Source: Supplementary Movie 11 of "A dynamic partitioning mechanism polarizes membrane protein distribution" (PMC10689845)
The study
The authors image live cells, mainly Dictyostelium, to ask how different classes of membrane proteins come to be arranged on the plasma membrane during signalling.

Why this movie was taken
It belongs to a set of global stimulation tests on differentiated Dictyostelium cells. Cells are treated with 5 µM latrunculin A, which blocks actin polymerization and immobilizes them, and cAMP (10 µM final) is added to the whole chamber at time 0 to activate the cAR1 receptors. One cell is shown twice, side by side: left, green, KikGR-Gβ (G-protein βγ subunit, attached to the membrane by a lipid on Gγ); right, magenta, PHCrac-mCherry (sensor that binds the lipid PIP3). Confocal imaging, one frame every 2.5 s. The printed clock, in seconds, runs from -27.5 to 95.0; a label marks cAMP stimulation. Scale bar 10 µm.

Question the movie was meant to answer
Where in the cell is each of the two proteins before and after cAMP is added, and does either distribution change over time?

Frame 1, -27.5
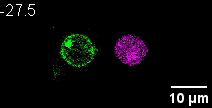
This Dictyostelium cell, differentiated to the stage when it uses cAMP as its chemoattractant, reads the signal through cAR1 receptors in its plasma membrane. In earlier work, cAMP-bound cAR1 activated the G protein, separating Gα2 from Gβγ; Gβγ signalling then led through Ras to PI3K, which makes PIP3 on the inner membrane leaflet. PHCrac is cytosolic until PIP3 appears, so its move to the membrane reports that lipid. Gβγ is held at the membrane by the lipid on Gγ. Adding cAMP to the whole chamber activates receptors all around the cell, testing whether the lipid-anchored Gβ and the recruited sensor redistribute, and whether they do so together. Latrunculin removes actin-driven shape change and movement, so any change should reflect signalling.

The cell is now unstimulated and nearly round, about 9 µm across, as expected without an actin-driven front. KikGR-Gβ outlines the whole periphery in a grainy but roughly even rim, with weak signal inside; one bright spot just beneath the membrane is probably an internal membrane compartment or clumped reporter. PHCrac fills the cell interior without a rim, so its membrane holds too little PIP3 to recruit the sensor detectably: the pathway is at rest.

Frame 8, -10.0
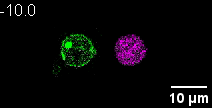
The cell stays at rest over these 17.5 s before cAMP arrives, and neither protein is lastingly redistributed. KikGR-Gβ still lines the whole periphery; short brighter stretches of the rim come and go between frames, no more than the signal's grain, so they are not evidence of Gβ gathering into domains. The bright Gβ spot persists under the same part of the membrane, barely shifting, which favours a lasting internal compartment or aggregate over a brief membrane event.

PHCrac remains throughout the interior with no rim or patch at the membrane. In other work, latrunculin-treated Dictyostelium can form PIP3 patches spontaneously, because the Ras–PI3K network can fire without actin; none is visible in this optical section. PIP3 production is therefore probably being kept low, with PTEN and other phosphatases removing what little forms. This steady baseline means that a clear shift after cAMP could reasonably be attributed to receptor activation.

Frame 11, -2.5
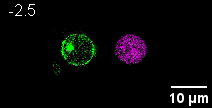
The cell is still unstimulated in the last frame before cAMP, and neither signalling protein has redistributed. KikGR-Gβ lines the whole membrane, with bright stretches that shift from frame to frame, while PHCrac fills the interior without a rim or patch, so PIP3 remains too low to recruit it detectably. A slight outward bump on the side opposite the bright Gβ spot looks flatter in this frame, but faint Gβ still extends beyond the rim there, so the bump has not clearly gone. It gathered no visible PHCrac patch, so it is probably a passive membrane irregularity rather than a signalling-driven protrusion.

The Gβ spot drifted about 0.8 µm along the cell's side and slightly inward, in a fairly steady direction, while the cell stayed in place. This supports an internal body rather than a domain fixed in the plasma membrane. Because latrunculin spares microtubules, motor transport could move it, but so could diffusion; the movie cannot separate these.

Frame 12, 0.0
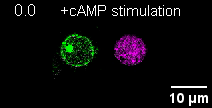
The cell has just been given cAMP, but neither protein has visibly responded. PHCrac still fills the interior without a brighter rim, so PIP3 has not risen enough to recruit it detectably. KikGR-Gβ still lines the whole membrane in a grainy ring, and its internal spot persists.

This does not mean the receptors are silent. The cAMP may still be mixing through the chamber, and in other work G-protein activation took only seconds, while PHCrac recruitment typically peaked about 5–10 s after uniform stimulation, since Ras and PI3K must first act and PIP3 accumulate. Gα2 could also separate from Gβγ without changing this image, because Gβγ keeps its own lipid anchor; the Gβ signal reports location, not activation.

A small PHCrac-poor gap near the cell edge is probably a vacuole excluding the cytosolic sensor, or just signal grain; one frame cannot decide.

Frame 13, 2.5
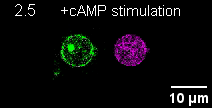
The cell has begun to make PIP3. PHCrac has started to leave the cytosol for the membrane all around the cell: its interior signal is nearly a fifth below the resting level, lower than in any frame before cAMP, while its outer edge has brightened on every side. Recruitment is only partial, since the interior is still as bright as the edge and no sharp rim stands out. An onset within 2.5 s of the first frame labelled for stimulation is fast but plausible, since receptor, G protein, Ras and PI3K must act in sequence before enough lipid builds up to hold the sensor.

KikGR-Gβ has not changed: it still lines the whole periphery, and its internal spot persists. On the side opposite that spot, a small bump carries Gβ, as it did at 0 s, and now a trace of PHCrac, which could be cytosol filling a membrane bulge or sensor captured by its membrane. The PHCrac-poor gap seen at 0 s is gone, making signal grain more likely than a lasting vacuole.

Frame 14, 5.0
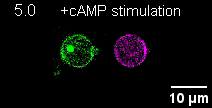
The cell is now making PIP3 around its whole edge: PHCrac has gathered into a thin, uneven rim while its interior signal has dropped to about half the resting level, as expected when a cytosolic sensor is captured by newly made lipid. This is the partial recruitment seen at 2.5 s carried to a clear response, and it fits Ras and PI3K being switched on all around the cell within seconds.

Recruitment is strongest along a short stretch at the base of the small bulge. PIP3 production may be ahead there, perhaps because Ras or PI3K is locally more excitable, or folded membrane may place more lipid in the optical section. The bulge itself now stands out further from the cell, carrying more Gβ but only a faint PHCrac outline, so the brightest PHCrac lies at its base. The cell may be swelling outward here, or the bulge may have moved into focus.

Elsewhere KikGR-Gβ still lines the whole periphery as before, and its internal spot persists. The two proteins have therefore responded differently: PHCrac moves to the membrane while Gβ, already there, shows no clear redistribution.

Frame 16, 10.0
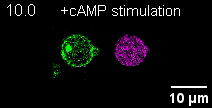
The cell is ending its first PIP3 response, although nothing was done to remove the cAMP. PHCrac's rim weakened by 7.5 s, lasting best on the side with the bulge, and by 10 s no clear rim stands out, but recovery is not complete: the interior is still about a fifth dimmer than before cAMP and the edge slightly brighter, so some sensor remains at the membrane. PHCrac returns to the cytosol when PIP3 falls, so the lipid is being removed faster than it is made. In other work, this is adaptation: under steady cAMP, Ras activity subsides through RasGAPs, PI3K follows, and PTEN, which briefly leaves the membrane, returns and degrades PIP3 (PMC13163001). The movie shows the fall in PIP3 but not which step causes it.

KikGR-Gβ keeps lining the whole periphery while PIP3 rises and falls, without visible loss from the rim. That does not show that the G protein switched off: in earlier FRET work, Gα2 and Gβγ stayed separated while cAMP was present, placing adaptation downstream. The bulge has meanwhile grown to its largest so far, with about twice the Gβ signal beyond the rim that it had before cAMP. With actin assembly blocked, pressure pushing out weakly supported membrane is one possible cause, and a change in focus another; the timing alone does not show that cAMP caused it.

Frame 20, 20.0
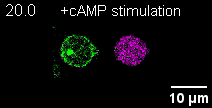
The cell completes its return to the adapted state over these 10 s, with no cAMP washout. PHCrac's interior signal climbs back to about its resting level by 15 s, while its edge stays slightly brighter than before stimulation until about 17.5 s; by 20 s the distribution matches the resting cell, with no rim or patch. PIP3 removal is therefore overtaking synthesis gradually rather than in one step. In other work on actin-free cells, uniform cAMP gave a single transient PIP3 or Ras response with near-complete PIP3 recovery, while a small second phase of Ras activity appeared only at the protrusions of cells with intact actin (PMC9630474). A second phase would therefore not be expected here, and none is visible.

KikGR-Gβ still lines the whole membrane. Its rim is denser at the base of the bulge at 15 and 17.5 s, then looks more broken up at 20 s as the bulge, briefly smaller at 15 s, stands out again. PHCrac does not gather into a rim there, so folded or tilted membrane in the optical section probably explains this better than Gβ recruitment.

The internal Gβ spot moved about 1 µm along the cell's side and slightly inward, mostly between 12.5 and 15 s, further supporting a mobile internal body. Its link to cAMP is unclear, since it was drifting before stimulation.

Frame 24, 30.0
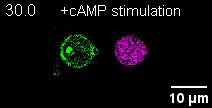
The cell remains adapted through 30 s, with PIP3 too low to hold PHCrac at the membrane although cAMP has not been washed out. The sensor still fills the interior and forms no clear rim. At 30 s its signal looks coarser, with slightly brighter clumps, but these lie within the cytosol and appear in a single frame, so they are not evidence that a second PIP3 phase has begun. PHCrac also enters the small bulge without outlining it, as expected for cytosol filling a membrane bulge.

KikGR-Gβ still lines the whole periphery. Its signal in the bulge thickens at 27.5 s and thins again by 30 s, without matching PHCrac recruitment, so changing membrane folds or focus probably explain it.

The internal Gβ spot drifted slightly one way along the cell's side, then jumped back nearly 1 µm between 27.5 and 30 s. This reversal weakens the earlier impression of steady drift, though both diffusion and two-way microtubule transport remain possible.

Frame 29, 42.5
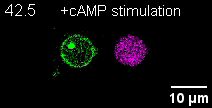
The cell remains adapted: by 42.5 s, PIP3 is still too low to hold PHCrac at the membrane, with no cAMP washout. The sensor fills the interior without a rim or patch, and its coarse texture at 30 s did not develop into recruitment, confirming it as signal grain. The continued absence of a second PIP3 phase fits the blocked actin, since in other work the second Ras response depended on actin-based protrusions (PMC9630474); a patch out of focus cannot be excluded.

KikGR-Gβ still outlines the whole periphery, so sustained adaptation, like the first response, passes without visible redistribution. The bulge, which stayed enlarged until 32.5 s, fluctuates and loses about a third of its Gβ signal by 42.5 s. It shows no PHCrac patch, and the PIP3 pulse was over well before it began to shrink, so it did not need continuing PIP3; relaxing membrane or a focus change could explain the retreat.

The internal Gβ spot moved about 1.2 µm along the cell's side at nearly constant depth, mainly in short steps separated by little net movement. Intermittent transport or diffusion could explain this.

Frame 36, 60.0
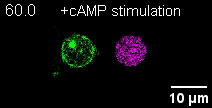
The cell remains adapted a full minute after cAMP was added: PHCrac stays in the interior and forms no rim or patch, so PIP3 at the membrane is still too low to recruit it detectably. Its coarser texture and small gaps at 55 and 60 s change from frame to frame, so they are signal grain. Without washout and a second stimulus, the movie cannot tell whether the cell could respond again.

KikGR-Gβ still lines the whole periphery. Interior grains vary, but the rim shows no lasting loss that would indicate release of Gβ from the membrane. The bulge is back to about its size before cAMP: it keeps a faint Gβ outline, while PHCrac no longer visibly fills it from about 50 s, because it has shrunk, thinned or tilted out of focus.

The internal Gβ spot moved about 0.7 µm along the cell's side between 47.5 and 50 s, hardly at all over the next three frames, then partly back by 60 s, ending about 0.4 µm from where it began. The cell itself stayed in place, so this is movement within it.

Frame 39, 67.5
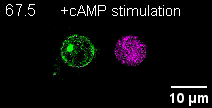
The cell remains adapted at 67.5 s: PHCrac still fills the interior without a rim, so membrane PIP3 is too low to recruit it detectably, with no cAMP washout. A slightly brighter PHCrac clump near the edge at 65 s is gone by the next frame, so it does not mark the start of a patchy second PIP3 phase.

KikGR-Gβ still lines the whole periphery. Its rim thickens beside the small bulge at 62.5 s and a short stretch there is bright again at 67.5 s, but PHCrac does not join it. Gβ signal has varied at this site before, so folded or tilted membrane remains a likelier cause than local Gβ recruitment.

The internal Gβ spot moves just over 1 µm along the cell's side, mostly between 65 and 67.5 s, while staying about 2 µm beneath the membrane. This fits the intermittent motion of an internal body, with no accompanying change in PIP3.

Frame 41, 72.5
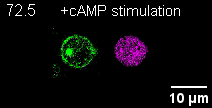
The cell remains adapted at 72.5 s: PHCrac still fills the interior with no rim or patch, so PIP3 stays too low to recruit it detectably and the second phase has not appeared in this optical section.

The small bulge opposite the Gβ spot becomes more distinct. The bright Gβ stretch at its base at 67.5 s broadens at 70 s and extends into the bulge by 72.5 s, when PHCrac also reaches slightly outward there without outlining it. The bulge has therefore probably refilled with cytosol or come back into focus, and its tilted or folded membrane can account for the denser Gβ without local recruitment. Elsewhere KikGR-Gβ still lines the periphery in a grainy ring.

The internal Gβ spot moves about 1 µm along the cell's side, spread over both frame intervals rather than in one jump, while staying about 2 µm beneath the membrane. Diffusion or microtubule transport could still explain this.

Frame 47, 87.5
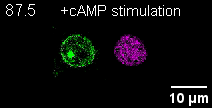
The cell remains adapted through 87.5 s: PIP3 is still too low to hold PHCrac at the membrane, so the sensor fills the interior in every frame without forming a rim or patch. The second PIP3 phase is therefore still absent from this optical section, with no cAMP washout.

KikGR-Gβ still lines the whole periphery. From 80 s its rim looks less crisp and more grains appear inside, but the ring persists, so a small focus shift or signal grain is likelier than Gβ leaving the membrane. The bulge that stood out at 72.5 s recedes, unevenly, to a faint Gβ fringe, and PHCrac no longer extends into it. This reversal supports a passive bulge that changes shape or moves through focus, rather than lasting Gβ gathering there.

The internal Gβ spot barely moves until 80 s, then covers just under 1 µm along the cell's side and slightly inward in short steps, continuing its intermittent motion.

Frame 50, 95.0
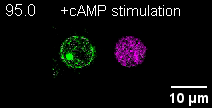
The cell ends the movie still adapted: at 95 s PIP3 remains too low to hold PHCrac at the membrane, with no cAMP washout. The sensor looks uneven inside the cell at 92.5 and 95 s, but the difference between the two sides is no larger than in many earlier frames and the brightest clump lies well inside the edge, so it is cytosolic grain rather than a late PIP3 patch. No second phase appeared in this optical section.

KikGR-Gβ still lines the periphery, including a slightly thicker stretch beside the faint remnant of the bulge, where it has fluctuated before. Its internal spot moves just under 1 µm along the cell's side by 90 s, then slightly outward at the end.

Over the whole movie, PHCrac was recruited from 2.5 s, peaked at 5 s and was nearly all released by about 15 s, whereas Gβ showed no lasting redistribution; the bulge enlarged from about 5 to 32.5 s and then shrank. In this cell, transient PIP3 signalling therefore did not require Gβ to leave the membrane or gather visibly; G-protein activity itself was not measured.

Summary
Differentiated Dictyostelium cells sense cAMP through cAR1. In earlier work, the activated receptor separated Gα2 from Gβγ, leading through Ras to PI3K, which makes PIP3 on the inner membrane leaflet. PHCrac is cytosolic until PIP3 captures it; Gβγ is already held at the membrane by the lipid on Gγ. With latrunculin blocking actin assembly, the cell stays nearly round and in place.

From -27.5 to 0 s, KikGR-Gβ lines the whole periphery and PHCrac fills the interior. At 2.5 s PHCrac recruitment has begun: the interior is nearly a fifth dimmer and the edge brighter on every side. At 5 s it forms a thin, uneven rim and the interior is down to about half, showing PIP3 rising around the cell. The rim weakens by 7.5 s; at 10 s no clear rim remains but recovery is still partial, and it completes over roughly 15–20 s without cAMP washout. This fits adaptation, probably through delayed inhibition of Ras and PI3K plus PIP3 removal by PTEN, neither of which was imaged. PHCrac then stays cytosolic to 95 s, and Gβ keeps lining the membrane throughout.

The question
Before cAMP, Gβ is around the whole plasma membrane, plus one internal spot, and PHCrac is in the cytosol. After cAMP, PHCrac moves briefly to the membrane all around the cell, then returns to the cytosol. Gβ shows no lasting change: its average rim signal during the PIP3 response stays within about 10% of the level before cAMP, and its brighter stretches come and go before and after stimulation. A decline of several per cent late in the movie is gradual and could be bleaching or focus. The movie answers clearly for PHCrac: compare -2.5, 2.5, 5, 7.5, 10 and 20 s. For Gβ it clearly excludes large, lasting redistribution (-27.5, 5, 20, 95 s), but with grainy signal, one cell and one optical section, a small, local or very brief shift could be missed. It does not show whether the G protein was active.

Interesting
The internal Gβ spot moves intermittently, reverses, and ends about 3.6 µm from its start, with no consistent PHCrac counterpart. I am fairly sure it is a mobile internal body, but not whether it is an endosome, a Golgi-associated compartment or clumped reporter. Organelle markers, nocodazole and a KikGR-only control would help.

PHCrac is brightest at the base of the small bulge at 5 s, and its rim lasts best on that side at 7.5 s. The bulge, present before cAMP, also enlarges from about 5 to 32.5 s, carrying roughly twice its earlier Gβ signal beyond the rim, then shrinks back by about 45 s. This could mean locally stronger Ras–PI3K activity or less PTEN together with a pressure-driven, bleb-like swelling, but folded membrane or focus could look the same; I am fairly sure of the enlargement in this section, and my confidence in a cause, or in any link to cAMP, is low. Z-stacks with a membrane dye, a PTEN or Ras sensor, a buffer-only addition and more cells would separate these.

No second PIP3 phase appears by 95 s. The absence in this section is clear. The likeliest reason is the blocked actin: in other work, actin-free cells given uniform cAMP showed a single transient Ras response, while a small second one appeared at the protrusions of cells with intact actin (PMC9630474). This movie has no untreated cell to compare, so strong adaptation or variation between cells remains possible. Imaging many cells in three dimensions, with and without latrunculin and across cAMP doses, would test this.

